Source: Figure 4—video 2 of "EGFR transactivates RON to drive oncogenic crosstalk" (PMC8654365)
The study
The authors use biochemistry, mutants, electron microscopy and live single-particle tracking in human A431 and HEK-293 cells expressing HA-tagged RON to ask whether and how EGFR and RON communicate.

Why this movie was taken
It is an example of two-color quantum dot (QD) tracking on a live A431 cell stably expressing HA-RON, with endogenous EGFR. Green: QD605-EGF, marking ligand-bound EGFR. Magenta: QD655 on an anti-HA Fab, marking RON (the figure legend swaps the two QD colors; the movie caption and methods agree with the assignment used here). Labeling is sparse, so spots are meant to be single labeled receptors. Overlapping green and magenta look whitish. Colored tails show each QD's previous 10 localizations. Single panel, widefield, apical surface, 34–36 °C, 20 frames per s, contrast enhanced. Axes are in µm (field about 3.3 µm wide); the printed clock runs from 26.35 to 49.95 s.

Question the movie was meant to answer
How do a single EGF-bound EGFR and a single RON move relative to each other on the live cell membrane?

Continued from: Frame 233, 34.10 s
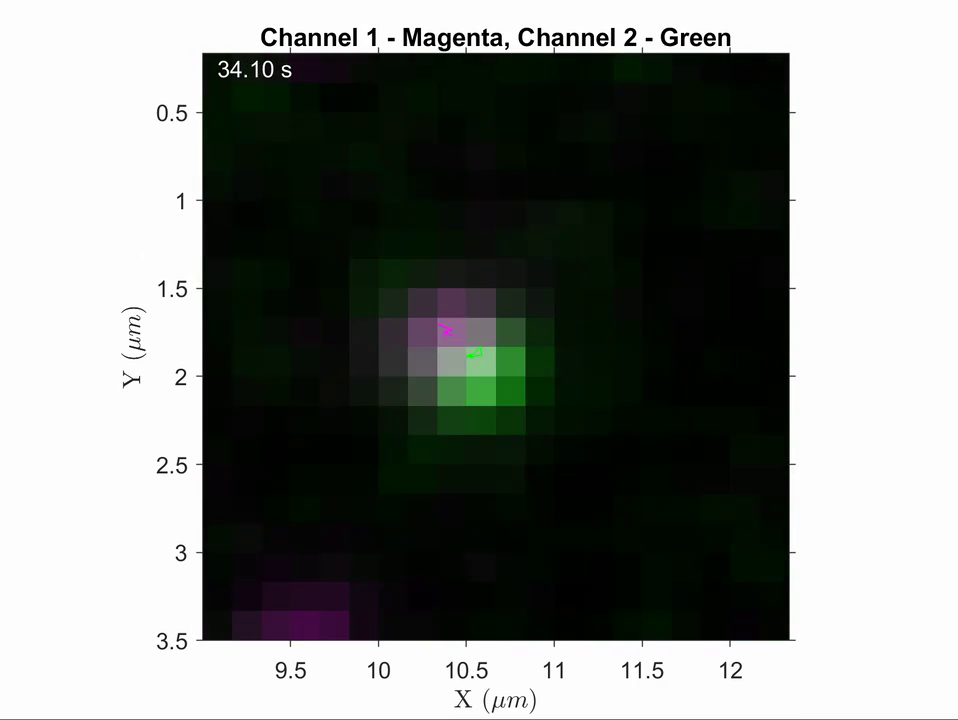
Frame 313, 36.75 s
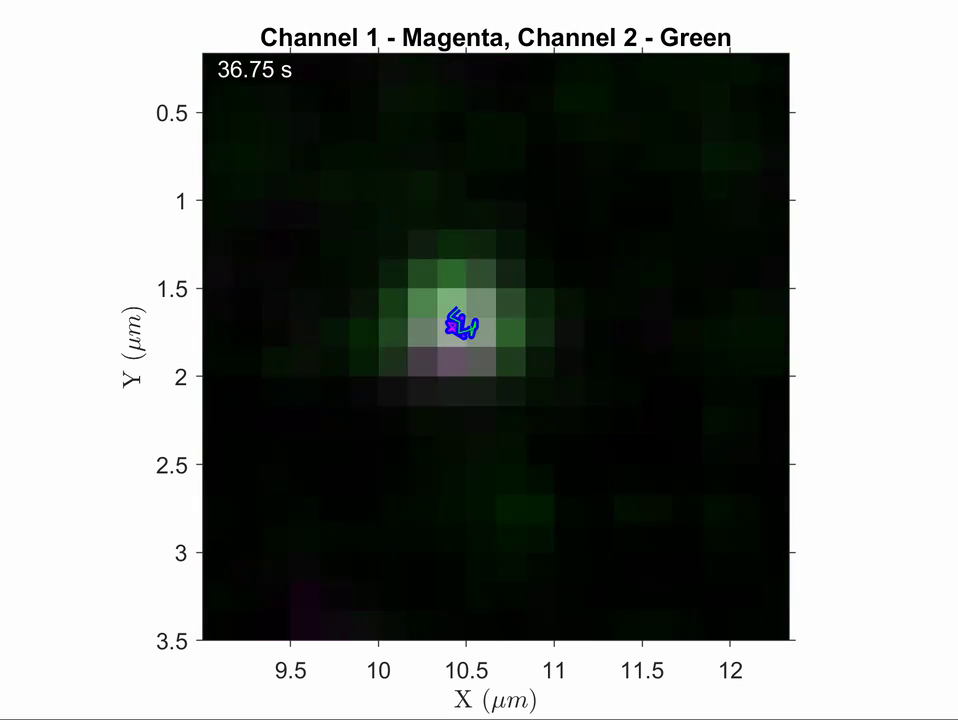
The EGF-bound EGFR now closes the last gap to RON, the strongest sign so far that the two form a complex. Until 35.40 s it keeps turning about 0.1-0.25 µm from RON. At 35.50 s it steps onto RON, and from then until 36.75 s the two stay about 0.05-0.1 µm apart, as near as two separately tagged receptors can usually be resolved here. At its earlier mobility, EGFR would probably have strayed about 0.3 µm in that time. An outline appears on the newest part of both tracks at 35.55 s and grows to enclose them; it is unexplained, but probably marks localizations the authors classed as interacting.

EGFR was on one side of RON before contact and ends slightly on the other, so a fixed channel-alignment error does not explain the earlier offset; the receptors were probably really apart then.

RON has barely moved, so EGFR joined RON's confinement. Direct binding would place EGFR's active kinase within reach of RON, but a shared corral or unlabeled go-between remains possible. A shared displacement, the more decisive test, is still missing: the small steps of the two show no clear correlation during this contact, and with RON held this still a true complex would have little motion to share.

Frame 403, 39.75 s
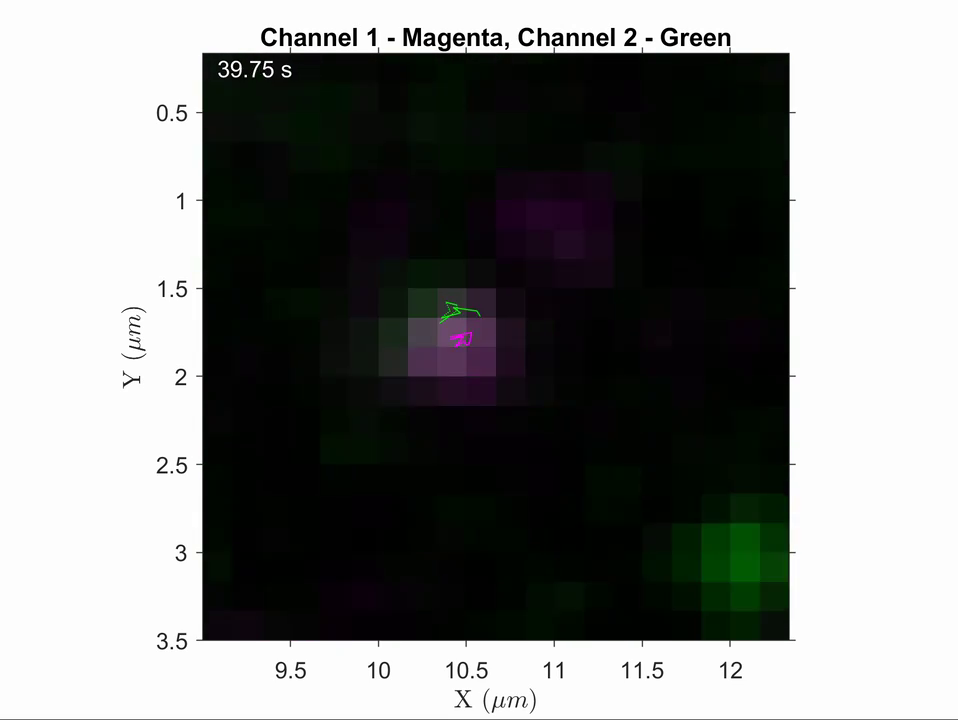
The EGF-bound EGFR slips off RON but does not leave, so their close contact was brief while the wider confinement lasts. From 36.90 s EGFR's newest steps fall outside the outline and the gap opens to about 0.2 µm; only the older part of each tail stays outlined, until 37.30 s. The contact therefore lasted about 1.4 s, and its end supports the guess that the outline marks localizations classed as interacting.

EGFR swings back, then takes larger steps away to 0.2-0.3 µm around 37.75-38.4 s, returns to within about 0.1 µm at 38.9-39.2 s without regaining the outline, moves off again to about 0.2 µm and is about 0.1 µm away at 39.75 s. Free diffusion at its earlier rate would typically have carried it about 0.5 µm in that time. A shared cortical corral, or repeated weak binding to RON or unlabeled receptors, could hold it there and would favor re-encounters.

RON moves far less than EGFR, but its small steps now tend to go EGFR's way (correlation about 0.5, against about 0 while they were well apart). This partial coupling persists while the receptors are 0.1-0.25 µm apart, which suggests a shared piece of membrane or scaffold that shifts with both rather than direct binding alone. Another EGF signal near the patch edge lights up at intervals from about 39.1 s, too far away to take part.

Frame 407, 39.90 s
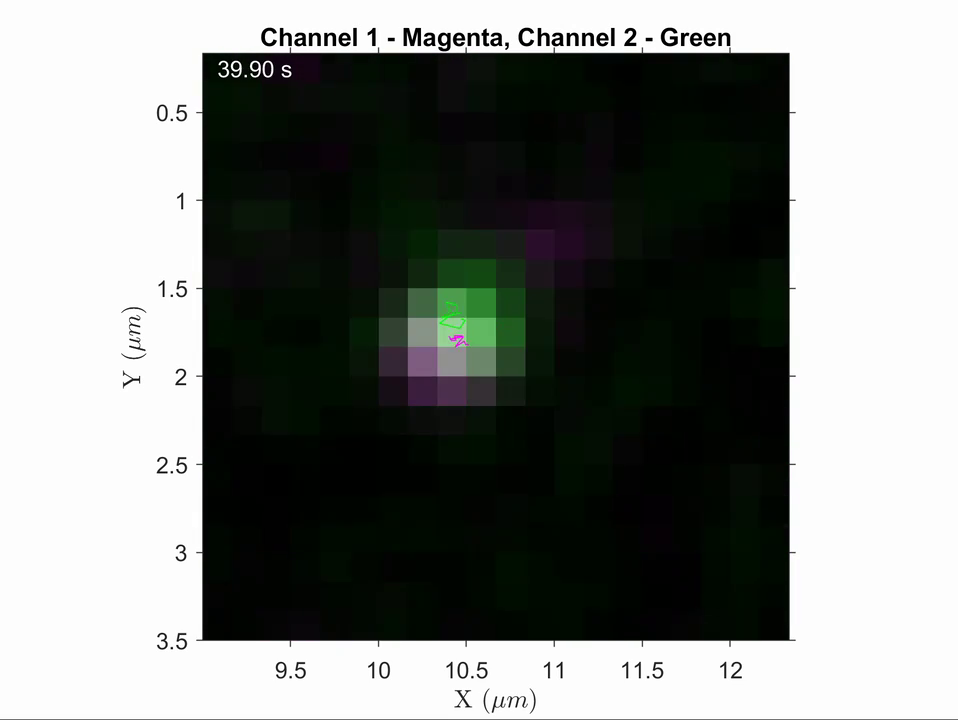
The EGF-bound EGFR remains caught beside RON, and over these 0.15 s it makes only small turning steps, leaving the two roughly 0.1 µm apart. Its QD is weak through 39.80 s and bright by 39.90 s in nearly the same place, so the brightening probably reflects QD blinking rather than a newly arrived receptor. RON keeps to its domain of about 0.1 µm, and neither track regains the outline. The receptors are therefore near enough to meet again quickly, but renewed binding is not shown. So short an interval cannot separate a shared corral from weak, repeated contacts.

The distant EGF signal is almost gone by 39.80 s, too fast for a membrane receptor to diffuse out of view. It had already come and gone at the same place several times in the previous 0.7 s, so a blinking QD on a slow EGFR is more likely than ligand passing in solution.

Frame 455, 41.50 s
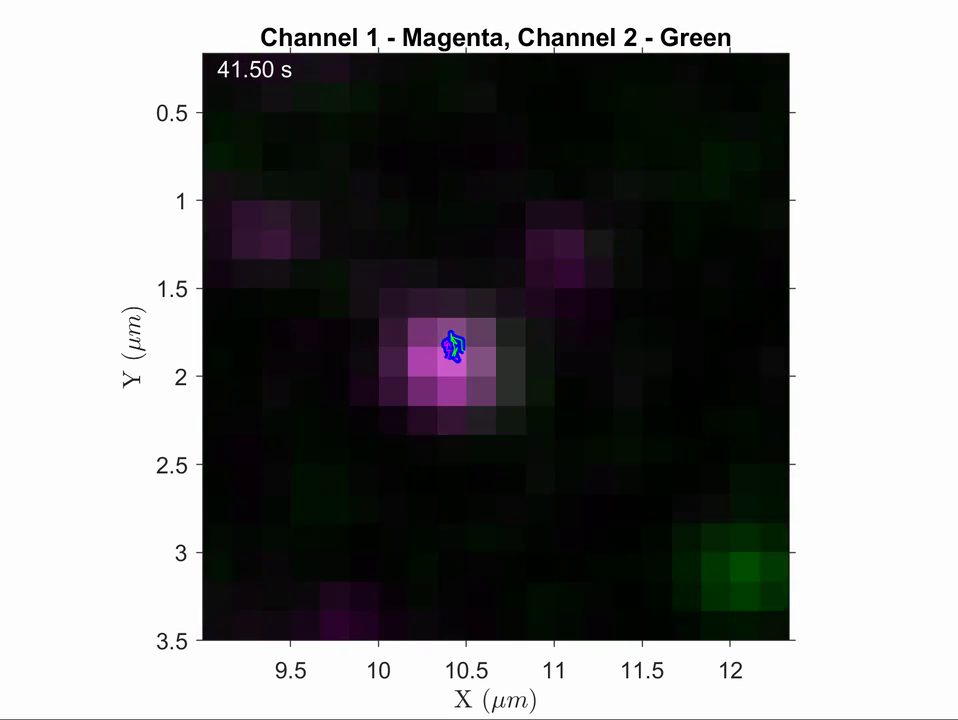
The EGF-bound EGFR re-engages RON after more than 3 s of wandering beside it, so their contact is repeatable. EGFR steps from one side of RON to within about 0.1 µm by 39.95-40.15 s, swings slightly out again around 40.60-40.70 s, and then closes in. At 40.80 s the outline returns on the newest part of both tracks, and by 41.20 s it surrounds both, interlaced at a typical separation of 0.06 µm, as they remain at 41.50 s. This is what rebinding would look like if local confinement kept the partners together between contacts.

This time the test of shared motion gives a signal. From about 40.70 to 41.50 s the small steps of the two receptors go the same way (correlation about 0.8, against about 0 while they were well apart), although each covers only some 0.05 µm. That fits a complex jiggling as one body, but a shared corral or an unlabeled go-between that moves with both would do the same. The QD-EGF is weak from about 40.95 s, so EGFR's exact position is less certain.

The distant EGF signal returns by 40.40 s, blinks off and reappears by 41.50 s at almost the same place, as a slow, EGF-bound EGFR with a blinking QD should.

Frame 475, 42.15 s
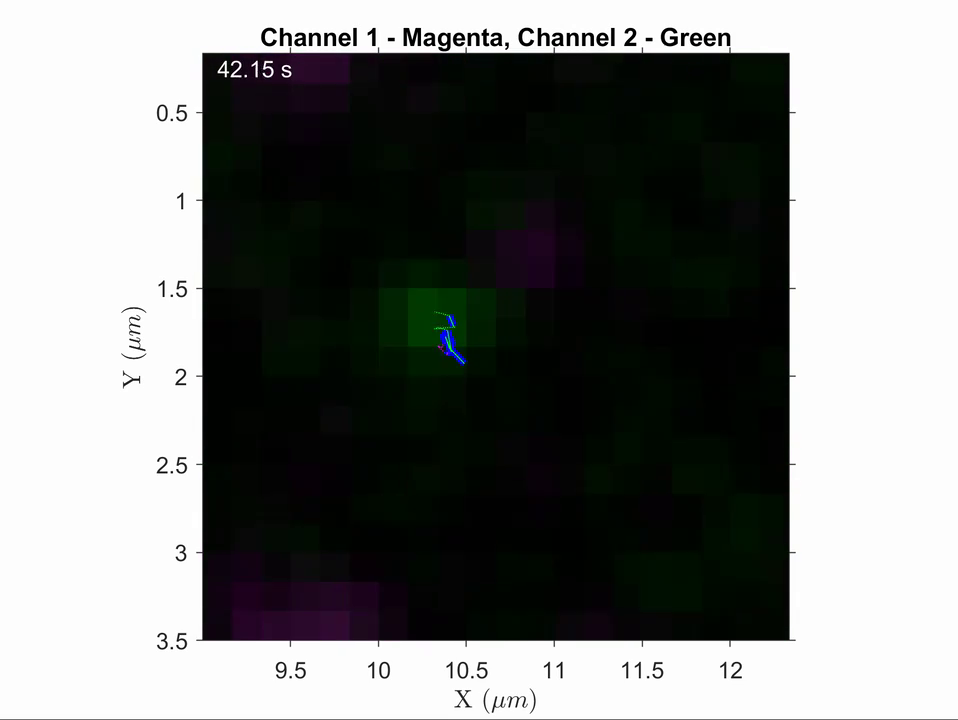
The renewed contact between EGF-bound EGFR and RON begins to loosen after a little over a second, so this looks like another short encounter rather than a lasting complex. Through 41.80 s the outlined tracks stay interlaced within about 0.1 µm. From 41.90 s the outline is broken by unmarked stretches of EGFR's path, and by 42.15 s EGFR has sidestepped about 0.15 µm, although the gap at 42.10 s, the last moment both shine, is still about 0.1 µm. The break could mean contact is flickering or that the classification is uncertain while the QD-EGF is weak.

RON does not simply stay behind: between 41.5 and 42.10 s it drifts about 0.08 µm in the direction EGFR is moving, so the gap opens less than EGFR's own step would make it. Then its QD goes dark at 42.15 s, and whether it moves on is hidden. Following part of the way fits a loose link or a shared confinement that is itself shifting, but a drift this small is only two to three times localization error.

A fainter RON about 0.8 µm away shifts by roughly 0.1-0.2 µm and may be less tightly held. The distant EGF signal disappears by 41.55 s, probably another blink.

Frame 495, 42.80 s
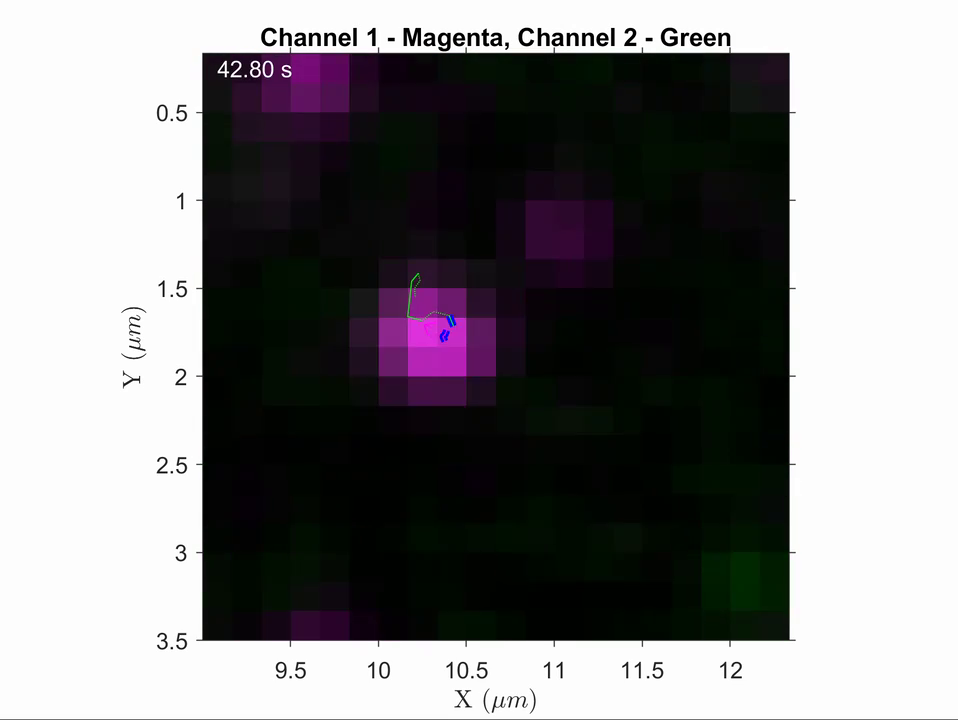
The EGF-bound EGFR separates from RON, so the second contact also ends as a short, reversible encounter, but the two first move together. Between 42.10 and 42.35 s EGFR sidesteps by more than 0.15 µm, and RON, lit again from 42.20 s, shifts about 0.1 µm the same way while staying 0.05-0.15 µm from it. The RON at the nearer patch edge does not jump this way, so this is not the whole membrane or stage moving. It is the clearest shared displacement so far, though small. Then EGFR alone steps about 0.2 µm away at 42.40 s, opening the gap to 0.3 µm. The outline stays only on older parts of the tracks. Regaining mobility on leaving is what unbinding would predict, though escape from a shared corral would look similar.

RON goes dark around 42.50-42.70 s and is bright again at 42.80 s, still about 0.1 µm from where it sat during the contact. The shift is therefore a real move of RON or of its confinement, not localization error, and RON does not follow EGFR's longer excursion.

EGFR may be turning back toward RON by 42.75-42.80 s, but its QD is so dim beside the bright RON that its position is uncertain.

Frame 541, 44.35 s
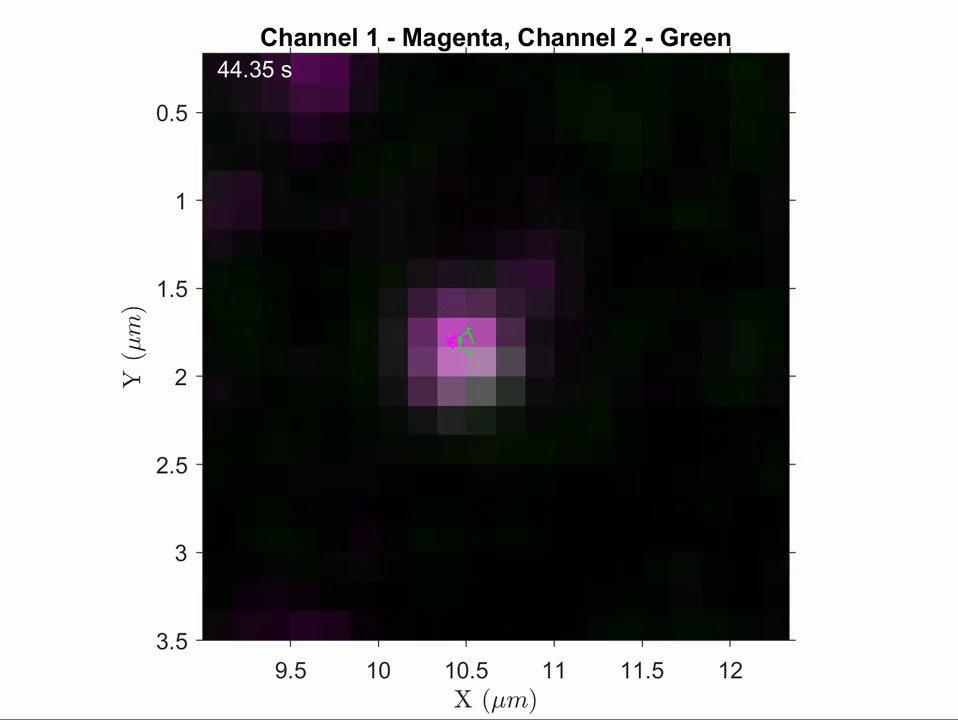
The EGF-bound EGFR returns to RON after its excursion, so leaving the contact did not free it from the neighborhood. EGFR moves back and forth about 0.2-0.3 µm from RON until about 43.00 s, then covers some 0.4 µm in 0.2 s and is beside RON by 43.20 s. It then stays roughly 0.1-0.15 µm away for about a second, turning from one side of RON to another by 44.35 s. No outline returns, so this looks like close proximity rather than renewed contact.

RON moves back too. When its QD lights again at 43.20-43.35 s it has shifted about 0.1 µm in the direction EGFR took, undoing its earlier displacement, while neither of the RONs at the patch edges makes such a jump. Out and back, the two receptors have thus shifted the same way at nearly the same time. But at the start of the return they were about 0.25 µm apart, too far for a direct complex, so the motion they share is better explained by a common confinement, or a scaffold linking both, than by binding alone. RON was dark at 43.10-43.15 s, so the exact order is hidden.

The fainter RON fades, reappears by 44.10 s and lies roughly 0.2 µm closer to the pair by 44.35 s. If it is the same receptor, it is less tightly held than the central RON.

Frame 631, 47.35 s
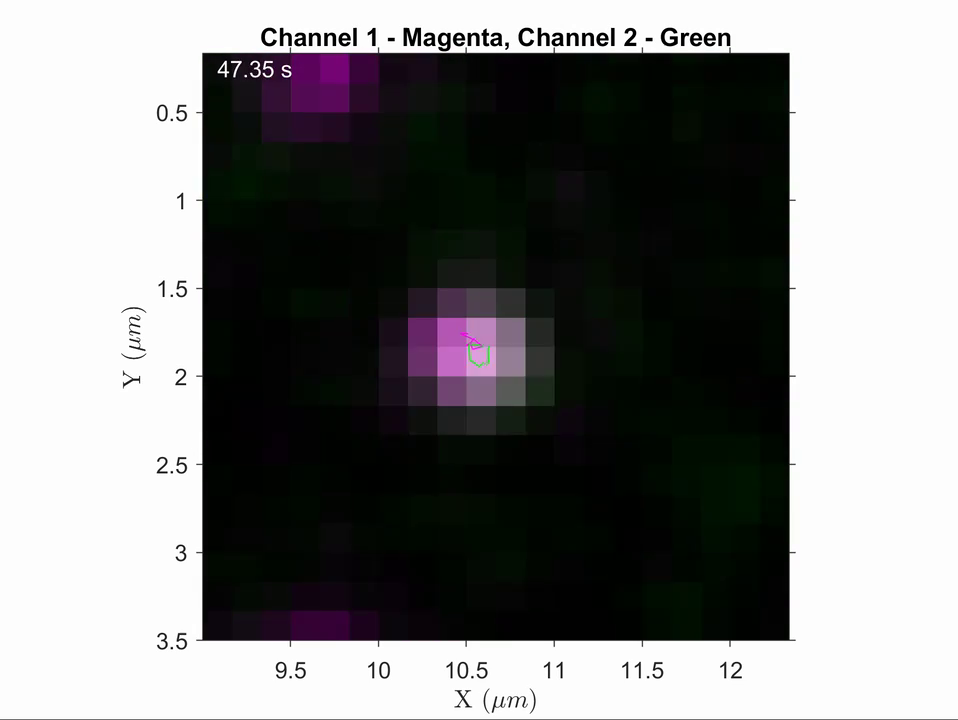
The EGF-bound EGFR stays caught beside RON for another 3 s, swinging between separation and close approach rather than leaving. It opens a gap of 0.2-0.25 µm by 44.80 s and holds it until about 46.0 s, then is within 0.05-0.1 µm of RON at 46.20-46.50 s. By 46.80 s it has swung out again to about 0.2 µm, returns within 0.15 s, and at 47.35 s the two paths touch. At its earlier mobility it would typically have strayed about 0.5 µm, so its confinement is real and outlasts each approach. A small cortical corral or repeated weak binding could both do this, and the second could include unlabeled receptors. No outline returns, so even the closest approaches are not clearly renewed contact.

RON shifts by about 0.1 µm over the interval, toward the side where EGFR lies, so its domain is not fixed in the membrane. The steps of the two are partly matched until about 46.0 s, while they are 0.2 µm apart, and unmatched after that although they are closer. Nearness and shared motion therefore do not go together here, which favors a common, slowly moving confinement over a complex.

The fainter RON near the pair is gone by 44.90 s, so its apparent approach cannot be followed.

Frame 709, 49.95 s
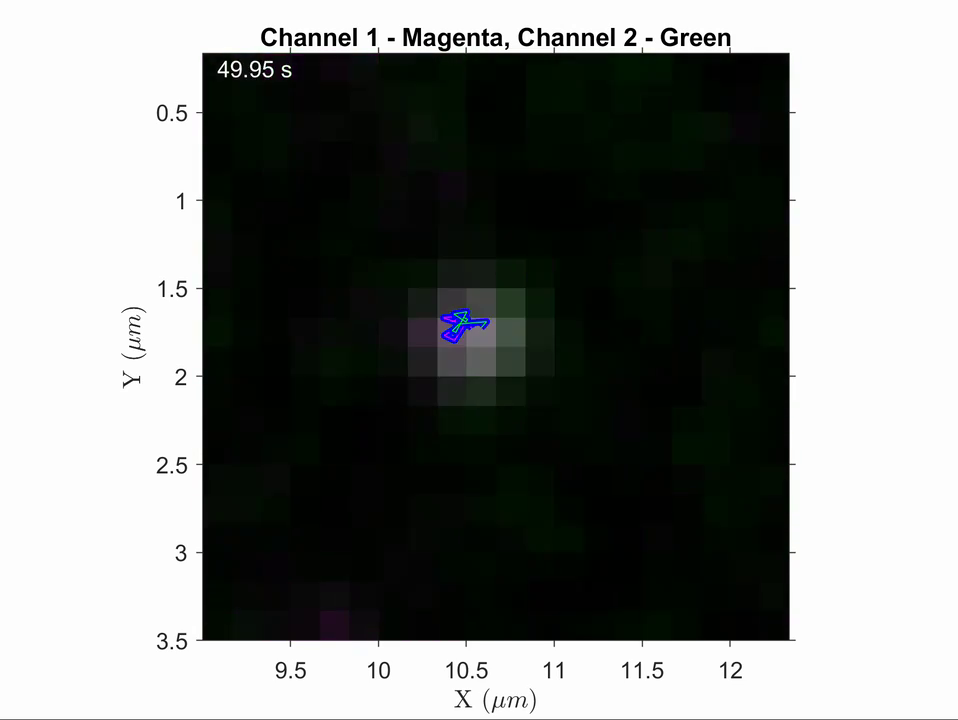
The EGF-bound EGFR engages RON a third time, and this contact still holds when the movie ends. EGFR first turns about 0.1 µm from RON, out to 0.2 µm at 48.60 s, without the outline. It then covers about 0.2 µm in 0.2 s, and from 48.75 s the outline appears on the newest steps of both tracks, which stay interlaced with a typical separation of 0.07 µm through 49.95 s.

RON now moves with it. Both shift about 0.06 µm the same way between 48.9 and 49.3 s, and in the last 0.15 s both move back together by about 0.15 µm. Over the contact their steps are strongly matched (correlation about 0.8, against about 0 while they were well apart and about -0.3 in the second before contact). This is the shared displacement that a complex should show. RON's signal is weak near 49.6 s, but both are measurable during the final shift.

Over about 14 s, one EGFR has lingered beside RON and made three outlined contacts, two lasting about 1.4 s and the last at least 1.2 s. This fits repeated, reversible association aided by confinement, giving EGFR's kinase repeated chances to reach RON. A shared scaffold or an unlabeled go-between that moves with both is not excluded, and phosphorylation is not visible here.

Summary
EGF-bound EGFR and RON diffuse in the same apical membrane, so contact depends on mobility and local trapping. RON stays within about 0.1 µm over any second or so, and its domain drifts over roughly 0.25 µm during the movie. EGFR becomes visible by 26.90 s, about 0.8 µm away, and wanders independently. It is immobile away from labeled RON from 30.90 to 32.55 s, breaks loose, and approaches to about 0.3 µm by 32.95 s. It then lingers about 0.2 µm from RON.

EGFR steps onto RON at 35.50 s, and the outline, probably marking localizations classed as interacting, covers new steps until about 36.9 s. EGFR slips aside, returns to outlined contact from about 40.8 to 42.1 s, and strays to 0.3 µm at 42.40 s. It is back beside RON by 43.20 s, and a third outlined contact, from 48.75 s, persists at the end. Repeated, reversible association aided by confinement would explain this. Phosphorylation is not visible.

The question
The movie answers this largely, for one pair. The receptors first move independently (26.90–32.75 s), then EGFR comes to RON, loses mobility, separates and returns. EGFR makes the longer moves, but RON moves with it in part. The correlation of their steps is about 0 while they are well apart, 0.6 in the second contact and 0.8 in the third; a long-lived EGFR–RON pair in a companion movie gives about 0.86. In other work on A431 cells, EGFR dimers were likewise recognized by sustained correlated motion [PMC3661486]. The first contact shows no such correlation (0.14), perhaps because RON hardly moved. The gaps of 0.3 µm at 37.80 and 42.40 s show that association is reversible.

This supports transient association but does not prove direct binding. Steps are also partly matched (about 0.5) at times without the outline, and around 42.2–43.3 s both shift about 0.1 µm or more out and back while up to 0.3 µm apart. A moving corral or a scaffold could do that; in carcinoma cells EGFR and RON are both recruited to syndecan complexes [PMC9190016]. Blinking, positions uncertain by tens of nanometers and a single pair mean that many pairs and non-binding controls are needed.

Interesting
1. RON is confined before labeled EGFR arrives, and a weak RON signal recurs near the same site at 26.35 and 41.50 s. Cortical actin or RON clustering could hold it. The central RON's confinement is fairly certain; the cause, and whether the weak signals are one receptor, are not. Test: track RON after mild actin disruption, at lower expression, and without EGFR.

2. EGFR stops for about 1.6 s away from labeled RON, then moves freely. This could be a homodimer forming and dissociating, or a clathrin contact; EGFR is known to enter immobile states of about a second, often in clathrin-coated pits [PMC4648588]. The stop is real, its cause unknown. Test: two-color QD-EGF tracking, labeled clathrin, and a kinase inhibitor.

3. Between contacts, EGFR mostly remains within 0.1–0.25 µm of RON for seconds, and their steps are sometimes matched at that distance. A shared, slowly moving domain might promote rebinding and repeated phosphorylation. Confinement is likely; rebinding is moderately supported. Test: compare return rates and step correlations with simulated confined non-binders and a non-interacting receptor, then disrupt actin.

